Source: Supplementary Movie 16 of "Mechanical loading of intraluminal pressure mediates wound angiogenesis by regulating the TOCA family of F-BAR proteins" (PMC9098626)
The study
The authors ask how blood flow-driven pressure inside vessels affects the growth of injured vessels, using zebrafish and an "on-chip" model. In the chip, human umbilical vein endothelial cells (HUVECs) migrate from a channel into a fibrin-collagen gel, with VEGF in the medium, and form hollow angiogenic branches. Hydrostatic pressure can be applied to the lumen (intraluminal pressure) or from the gel side, and removed by changing the water level in a connected syringe.

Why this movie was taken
It belongs to the pressure-release experiment, in which a branch under intraluminal pressure is filmed as that pressure is removed. Single panel, differential interference contrast (DIC, transmitted light), no fluorescent marker. Acute responses were filmed by continuous acquisition at 10 frames per second; that this file is that recording, not the later long time-lapse, is inferred from its frames and the file order. No clock or label is printed, and the exact frame of release is not stated. The scale bar is unlabelled (50 µm in the matching figure).

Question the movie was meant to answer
Does the shape of a branch change when intraluminal pressure is released, and if so how and how fast?

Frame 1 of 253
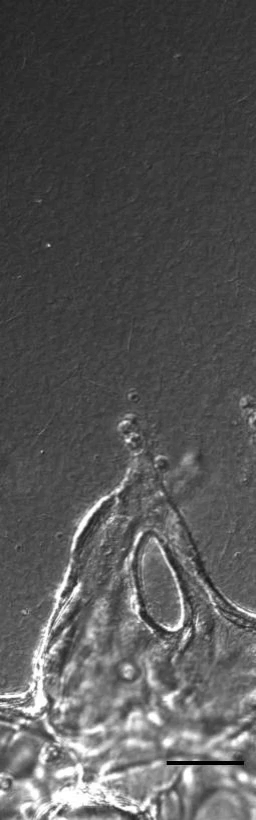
HUVECs have left the parent channel at the base and invaded the fibrin-collagen gel as one broad, tapering branch, with VEGF in the medium driving the sprouting. The endothelial cells form a thin wall around a lumen that should open into the channel, so fluid pressure from the channel pushes the wall outward. The wall's stretch, the cells' actomyosin tension and the elastic gel outside resist that push. Removing the pressure tests how much of the branch's calibre is held by this load: elastic recoil should narrow it within seconds, whereas active contraction or cell rearrangement would probably take longer.

At this moment the branch is wide and probably still pressurised, although one frame cannot prove it. Its flanks are sharp, smoothly drawn contours, spreading from a narrow tip to a base well over 100 µm across if the bar is 50 µm. Elongated cells lie along the flank wall, oriented along the branch. The smooth oval enclosed by endothelium is probably a pillar of gel that cells have grown around, though an internal cavity is possible. Rounded bodies at the tip may be blebs or detached cell fragments. The flank-to-flank width and the oval's outline are the baseline for any recoil.

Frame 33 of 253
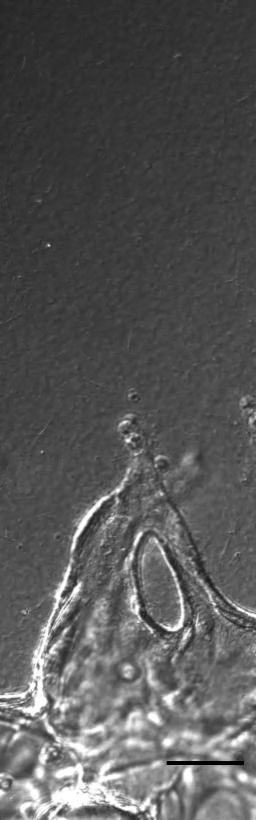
The branch holds its shape over these 32 frames, about 3 s if the file keeps the 10 frames per second acquisition. Both endothelial flanks, the oval they enclose, the rounded bodies at the tip and the cells at the base all stay in place, so the wall is at or very near mechanical balance. Most likely the intraluminal pressure is still on and is matched by wall tension and gel elasticity. A release too recent or too small to move the wall visibly can't be excluded.

The stillness also sets a useful baseline. Endothelial cells in gels typically migrate micrometres to tens of micrometres per hour, so crawling would be invisible over seconds, and the wall shows no spontaneous twitching or pulsing here. A coordinated inward shift of the flanks later, completed within seconds, would therefore point to a mechanical response to lost pressure rather than to migration.

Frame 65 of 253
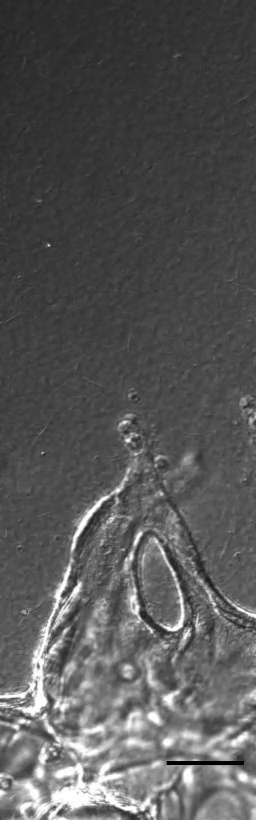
The branch still holds its calibre, now about 6 s into the recording if the file runs at 10 frames per second. The endothelial flanks, the oval they enclose, the rounded bodies at the tip and the cells near the channel mouth all keep their positions, with no progressive drift in either direction.

A wall that was still creeping outward under load should widen slowly, and one losing its load should start to narrow. Neither is visible, so the stretched endothelium and surrounding gel are probably at a steady balance with a constant pressure, and the release most likely has not happened yet. The alternative, that pressure has already fallen and the branch is stiff enough not to recoil, can't be ruled out from stillness alone.

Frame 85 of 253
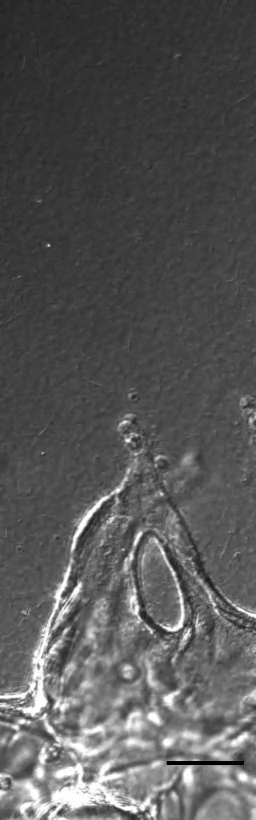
The branch starts to yield very slightly near the end of this interval, about 8 s into the recording if the file runs at 10 frames per second. The corner where the flank meets the channel wall, the lower rim of the oval and the rounded body near the base each move about 0.2 µm toward the channel, and the flank edges inward by 0.1 µm or so. About half of this comes in the last frame. The bodies at the tip and the distant gel stay within a few hundredths of a micrometre, so the whole field is not drifting.

The base is where a falling load would probably show early, because the branch is widest there and wall tension generally rises with radius for a given pressure. So small a movement may mean that lumen pressure is beginning to drop, perhaps as the syringe is handled. The branch is still almost fully distended, and a brief pressure fluctuation can't be excluded.

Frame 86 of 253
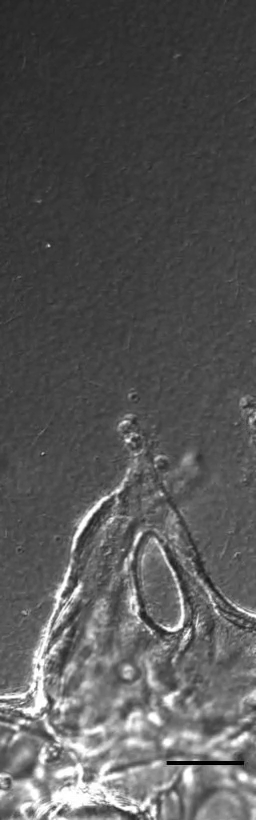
The branch yields a little more within this single frame, about 0.1 s if the file runs at 10 frames per second, so the balance between lumen pressure and wall tension is probably being disturbed. The channel-wall corner, the rounded body and the lower rim of the oval move about 0.2 µm toward the channel, and the flank shifts about 0.2 µm inward. The oval's rim beside the broad flank moves slightly the opposite way, out into the lumen.

The gel ahead of the branch moves by only about 0.1 µm and the bodies beside the branch not at all, which argues against a jolt of the whole stage. A small fall in lumen pressure would pull the walls inward and let an enclosed gel pillar expand, as seen here. The step is tiny, so most of the load is probably still on.

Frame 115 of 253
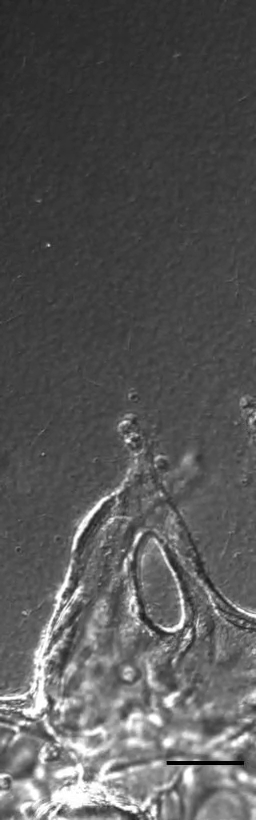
The branch is already losing some of its distension in small steps, now about 11 s into the recording if the file runs at 10 frames per second. Over these roughly 3 s the channel-wall corner and the rounded body near the base move about 0.7 µm toward the channel, and the flanks draw together by 1 to 2 µm across a middle about 105 µm wide. The movement is quick in the first frames, then a slow creep, then another quick step of about 0.4 µm around frame 110.

The oval widens by less than a micrometre, its rims moving into the lumen, as a gel pillar would if the fluid squeezing it lost pressure. Step and creep suggest that lumen pressure is falling in small decrements, with gel and endothelium relaxing after each. A slight reversal in the last frame, shared by the distant gel, may be a brief pressure rise. Bodies beside the branch stay fixed, so stage drift is an unlikely cause. The wall is still smooth and most of the calibre is kept.

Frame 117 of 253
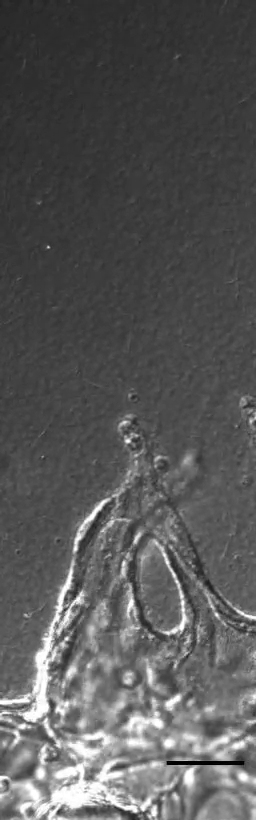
The branch now recoils abruptly, so the main pressure release has very probably begun. Within about 0.2 s, if the file runs at 10 frames per second, the channel-wall corner and the rounded body inside the branch move nearly 3 µm toward the channel, far faster than the small steps before. The gel beside the flank follows by about 1.7 µm, and the flanks draw together by 2 to 3 µm at mid-branch. The flank wall turns from fine parallel contours into a thicker, ragged band.

Losing channel pressure would let the compressed gel spring back and the stretched endothelium slacken, which is too fast for migration and suits passive recoil better than contraction. The oval widens by 1 to 2 µm, mainly by bulging into the lumen. A gel pillar freed from surrounding fluid pressure would do this, whereas a cavity sharing the lumen's pressure should shrink. Even distant gel moves about 1.3 µm toward the channel, but bodies beside the branch move only about 0.1 µm, which argues against a stage jolt and for a pressure pulse through the gel. Part of the wall's new contrast could still come from movement or focus.

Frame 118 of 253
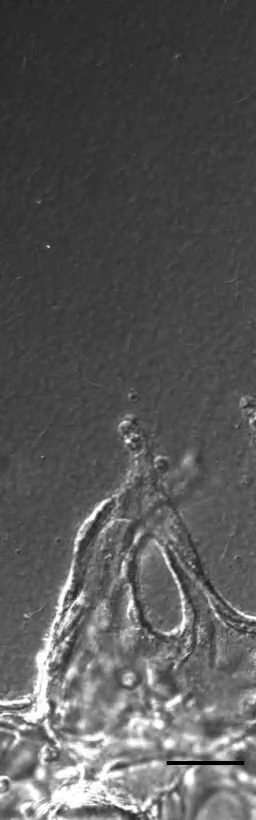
The branch goes on recoiling, but more slowly: the base and the rounded body move another 0.4 to 0.5 µm toward the channel in this single frame, about 0.1 s if the file runs at 10 frames per second. The flank shifts a further 0.1 to 0.4 µm toward the channel and inward, and the lower rim of the oval follows by about 0.4 µm, so the oval keeps enlarging.

The gel far ahead of the branch moves the other way, springing back by about 0.5 µm, while the gel beside the flank keeps its new position. Distant gel was therefore probably dragged only briefly by the pressure change, and is relaxing as fluid in its pores rebalances. The gel next to the branch has lost a load that it had been carrying. That difference, and the still bodies beside the branch, weaken the stage-jolt explanation. The flank wall stays ragged and thickened, consistent with endothelium that has gone slack.

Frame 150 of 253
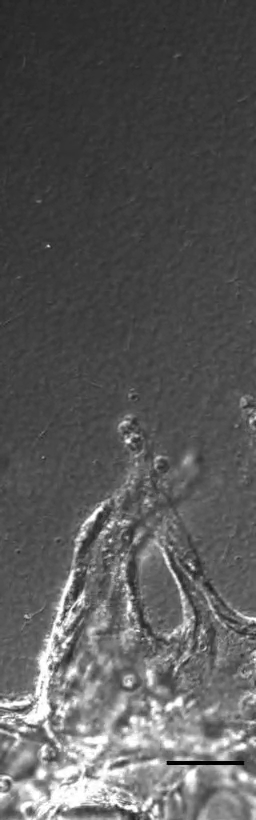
The branch is settling to a narrower calibre while its endothelium roughens. Over about 3 s, if the file runs at 10 frames per second, the channel-wall corner and the rounded body creep a further 1.1 µm toward the channel, slowing late in the interval. The flanks draw together by about 1.5 µm at mid-branch and about 3 µm nearer the tip, so sideways narrowing is real though modest. The bodies at the tip move by only about 0.1 µm.

The oval keeps enlarging: its lower rim moves about 1.3 µm toward the channel and the rim facing the broad flank nearly 1 µm into the lumen. This strengthens the reading of a gel pillar relieved of compression. Between flank and oval, smooth cell contours break up into granules, and the oval's lower rim becomes ragged. Bodies in the gel keep their sharpness, so a focus drift is an unlikely explanation.

The endothelial cells, no longer held taut, are probably wrinkling, blebbing or drawing together as their surface area becomes surplus. The slowing creep fits fluid drainage and viscoelastic relaxation; actomyosin could contribute to the cell changes.

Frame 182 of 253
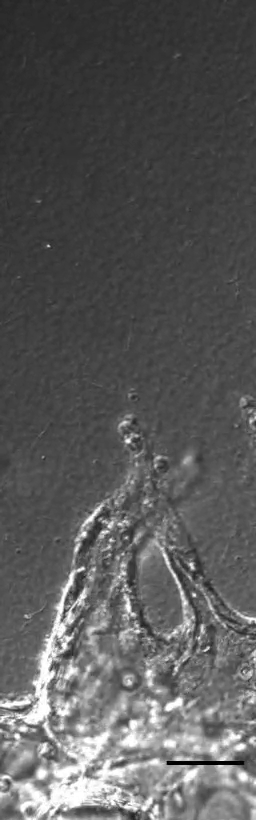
The branch has nearly reached a new mechanical balance in its overall shape, while its endothelium keeps reorganising. Over about 3 s, if the file runs at 10 frames per second, the channel-wall corner, the tip bodies and the narrowed width hold steady, and the rounded body near the base stops its creep and drifts back by about 0.3 µm. A quick shift, a slowing creep and then a plateau are what passive recoil of gel and wall would give once most of the load had gone.

The cells change far more than the outline. Near the tip the smooth flank contour breaks into separate beaded segments, bright granules gather between flank and oval, and just inside the lower flank the texture resolves into short streaks. The rim of the oval facing the flank shifts a further 0.4 µm into the lumen.

Neither the gel nor the bodies in it change in the same way, so this is probably a real response of slackened cells: folding, blebbing or local retraction of surplus membrane. Actomyosin could be gathering that slack, but no strong pull on the gel is evident.

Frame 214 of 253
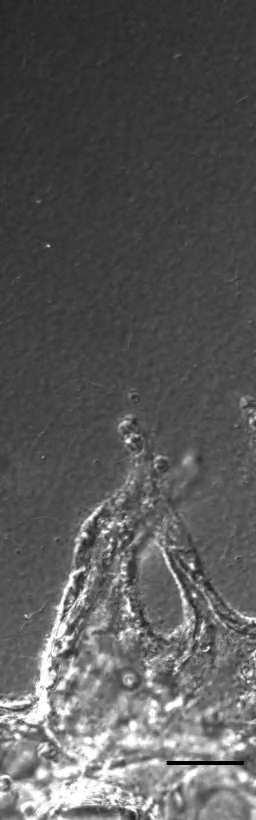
The branch keeps its new, slightly narrower shape while endothelium along its whole length continues to reorganise. Over about 3 s, if the file runs at 10 frames per second, the tip bodies and the width hold steady. The rounded body near the base moves about 0.3 to 0.4 µm back away from the channel and the channel-wall corner about 0.2 µm, so the recoil has stopped and partly reversed, perhaps because the gel is rebalancing its fluid or a little pressure is returning.

The cell changes are not confined to one place. Just above the channel corner, short streaks merge into coarser patches and the wall becomes beaded. Nearer the tip and beside the oval, granules also shift and coarsen. They build gradually while the gel and its bodies look the same, so focus drift is a weaker explanation. Folds in the slack endothelium may be joining, and actomyosin may be drawing the surplus membrane together, but no pulling on the gel toward the cells is evident.

The branch has narrowed by only a few micrometres and has not collapsed.

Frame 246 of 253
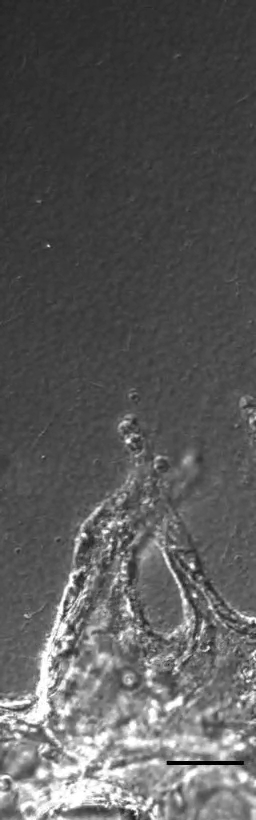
The branch holds its new mechanical balance while the endothelium goes on remodelling more slowly. Over about 3 s, if the file runs at 10 frames per second, the width and the tip bodies keep steady, and the channel-wall corner and rounded body drift another 0.2 µm or so back away from the channel. That slow return suggests fluid and stress are still rebalancing in the gel.

The cells still change along the flank, near the tip and beside the oval, at roughly three quarters of the amount seen over the previous 3 s. The smooth flank wall near the tip continues to thin into beads, and the coarse patches above the channel corner persist. The slackening is therefore slowing but has not stopped.

The ragged endothelial surface has not smoothed out about 13 s after the abrupt shift. A brief stage jolt would not explain that, whereas a lasting loss of stretch would. Adhesion to the gel probably keeps the flanks from falling inward further. Slow actomyosin activity may be shaping the surface, but no migration is visible.

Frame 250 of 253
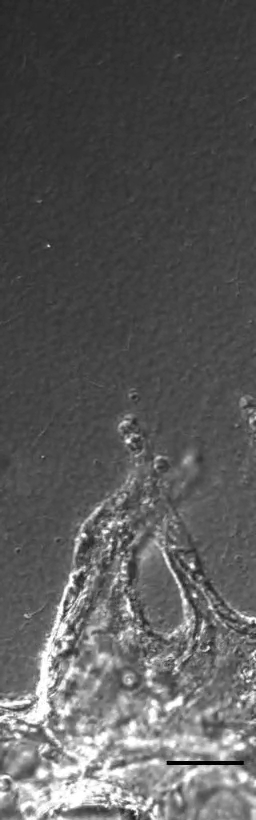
The branch stays in its new mechanical balance, with no landmark moving measurably over these four frames, about 0.4 s if the file runs at 10 frames per second. The endothelial flank, the wall around the oval, the rounded body near the base and the specks in the gel outside all hold their positions, so neither the wall nor the matrix is visibly moving. Fine texture in the cells alters very slightly, as expected if slack endothelium is still rearranging slowly.

So short an interval can't separate a true plateau from a very slow creep, but it fits the settling already seen. The ragged endothelial surface persists, as expected if lost stretch has not been restored. The slightly narrowed width is held, probably because the cells remain anchored to a gel stiff enough to stop the flanks falling further inward. Any slower narrowing by actomyosin tension or cell rearrangement would need a longer recording to detect.

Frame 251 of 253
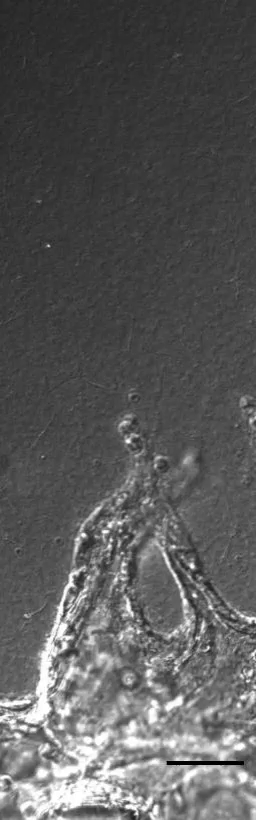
The branch remains at its new mechanical balance over this single frame, about 0.1 s if the file runs at 10 frames per second. The endothelial flanks, the wall around the oval, the tip bodies and the rounded body near the base all keep their positions, so neither the wall nor the gel is visibly recoiling, and no contraction pulls on them.

Fine texture sharpens at once in the gel far ahead of the branch, which no cell response could do within one frame, so this is video encoding. The granular endothelium hardly changes with it. The roughness built up over the preceding seconds is therefore not produced by this effect and remains good evidence that the cells have lost their smooth, stretched state.

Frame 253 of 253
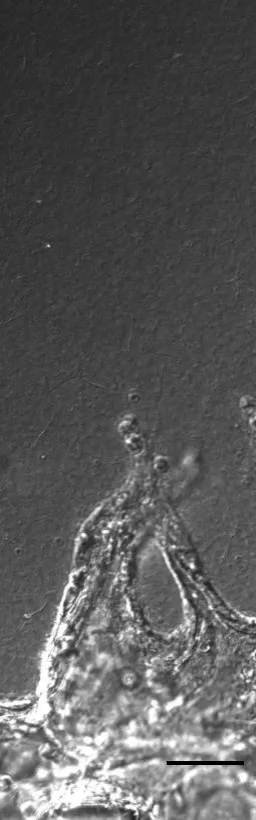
The branch ends the recording at rest, with no measurable change over these last two frames, about 0.2 s if the file runs at 10 frames per second. The endothelial flanks, the wall around the oval, the tip bodies and the rounded body near the base stay in place, as do the gel fibres ahead of the tip, so no recoil or contraction is visible in cells or matrix.

Across the movie, the branch deflates modestly. After small steps from about frame 85, the base jumps nearly 3 µm toward the channel within about 0.2 s, reaches about 5.5 µm in all by frame 150, then regains up to 1 µm. The branch narrows by 2 to 7 µm, a few per cent of its width, while the oval grows by several micrometres in both directions and the smooth endothelium becomes granular. That course suits passive recoil of gel and stretched endothelium, with cell rearrangement following, better than migration. Anchorage and gel stiffness probably keep the branch open. Flattening in depth would not be resolved here, and the release frame is inferred.

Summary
HUVECs have invaded the gel as one broad, tapering branch. Fluid pressure from the parent channel probably stretches the thin endothelium against cell tension and elastic gel. Until about frame 65 (6 s at the inferred 10 frames per second) nothing moves. From about frame 85 (8.4 s) the base yields toward the channel and the flanks draw in, in small steps totalling about 1.3 µm at the base by frame 113. Between frames 115 and 117 (11.4 to 11.6 s) the base jumps nearly 3 µm, very probably the main release. A slowing creep follows until about frame 150 (15 s), then the base drifts back by up to 1 µm.

The wall changes too. Thin and smooth at frame 86, it is thicker and ragged at frame 118, and granular along the flanks and around the oval by frame 246 (24.5 s). This roughening builds over seconds, while bodies in the gel stay equally sharp, so focus or encoding is unlikely to explain it. The endothelium has probably lost stretch and thickened or folded into the lumen.

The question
Yes, the branch changes shape, abruptly but modestly: compare frames 60, 118 and 150. It narrows by 2 to 7 µm across widths of about 74 to 105 µm, that is by 2 to 7 per cent, and its base moves about 5.5 µm toward the channel. The largest step takes about 0.2 s, the rest of the shape change about 3 s, and changes in the wall continue to the end. Bodies beside the branch move by only about 0.1 µm, so this is not a stage jolt. Passive recoil fits the speed better than migration. Fibrin and collagen gels are soft, with shear moduli of about 300 and 15 Pa when measured separately elsewhere (PMC4538789), so a small water head could plausibly deform them. The release frame is not marked, and one plane cannot measure lumen volume, so the cause and the full extent of deflation remain inferred.

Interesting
First, the oval enlarges as the branch narrows, by about 3 to 5 µm in width and 5 µm in length, most of it by frame 150. A gel pillar squeezed by the surrounding lumen would expand on release, whereas a cavity sharing the lumen's pressure should shrink. I am fairly confident that it is a pillar; labelled fibrin and confocal stacks would test it.

Second, the granular, beaded wall late in the movie may be endothelium folding, blebbing or retracting as stretch is lost, perhaps storing surplus membrane. The change is real, but its identity is uncertain, because DIC cannot tell folds from blebs. A membrane label with fast three-dimensional imaging, followed by restoring pressure, would test whether the wall smooths again.

Third, the gel reports two different responses. Gel beside the branch keeps its new position, while gel far ahead moves over 1 µm toward the channel and springs back within about 0.5 s. The near gel may have lost a sustained load, and the far gel may have felt only a passing pressure pulse through its pores. My confidence is moderate for the movement and low for the cause; tracking beads in gel without a branch would test it. The bodies at the tip are poor markers of the tip: tissue just behind them moves over 1 µm when they barely do, and in the long time-lapse of the same branch (Supplementary Movie 17) they stay in the gel as the tip withdraws, so they are probably detached fragments.

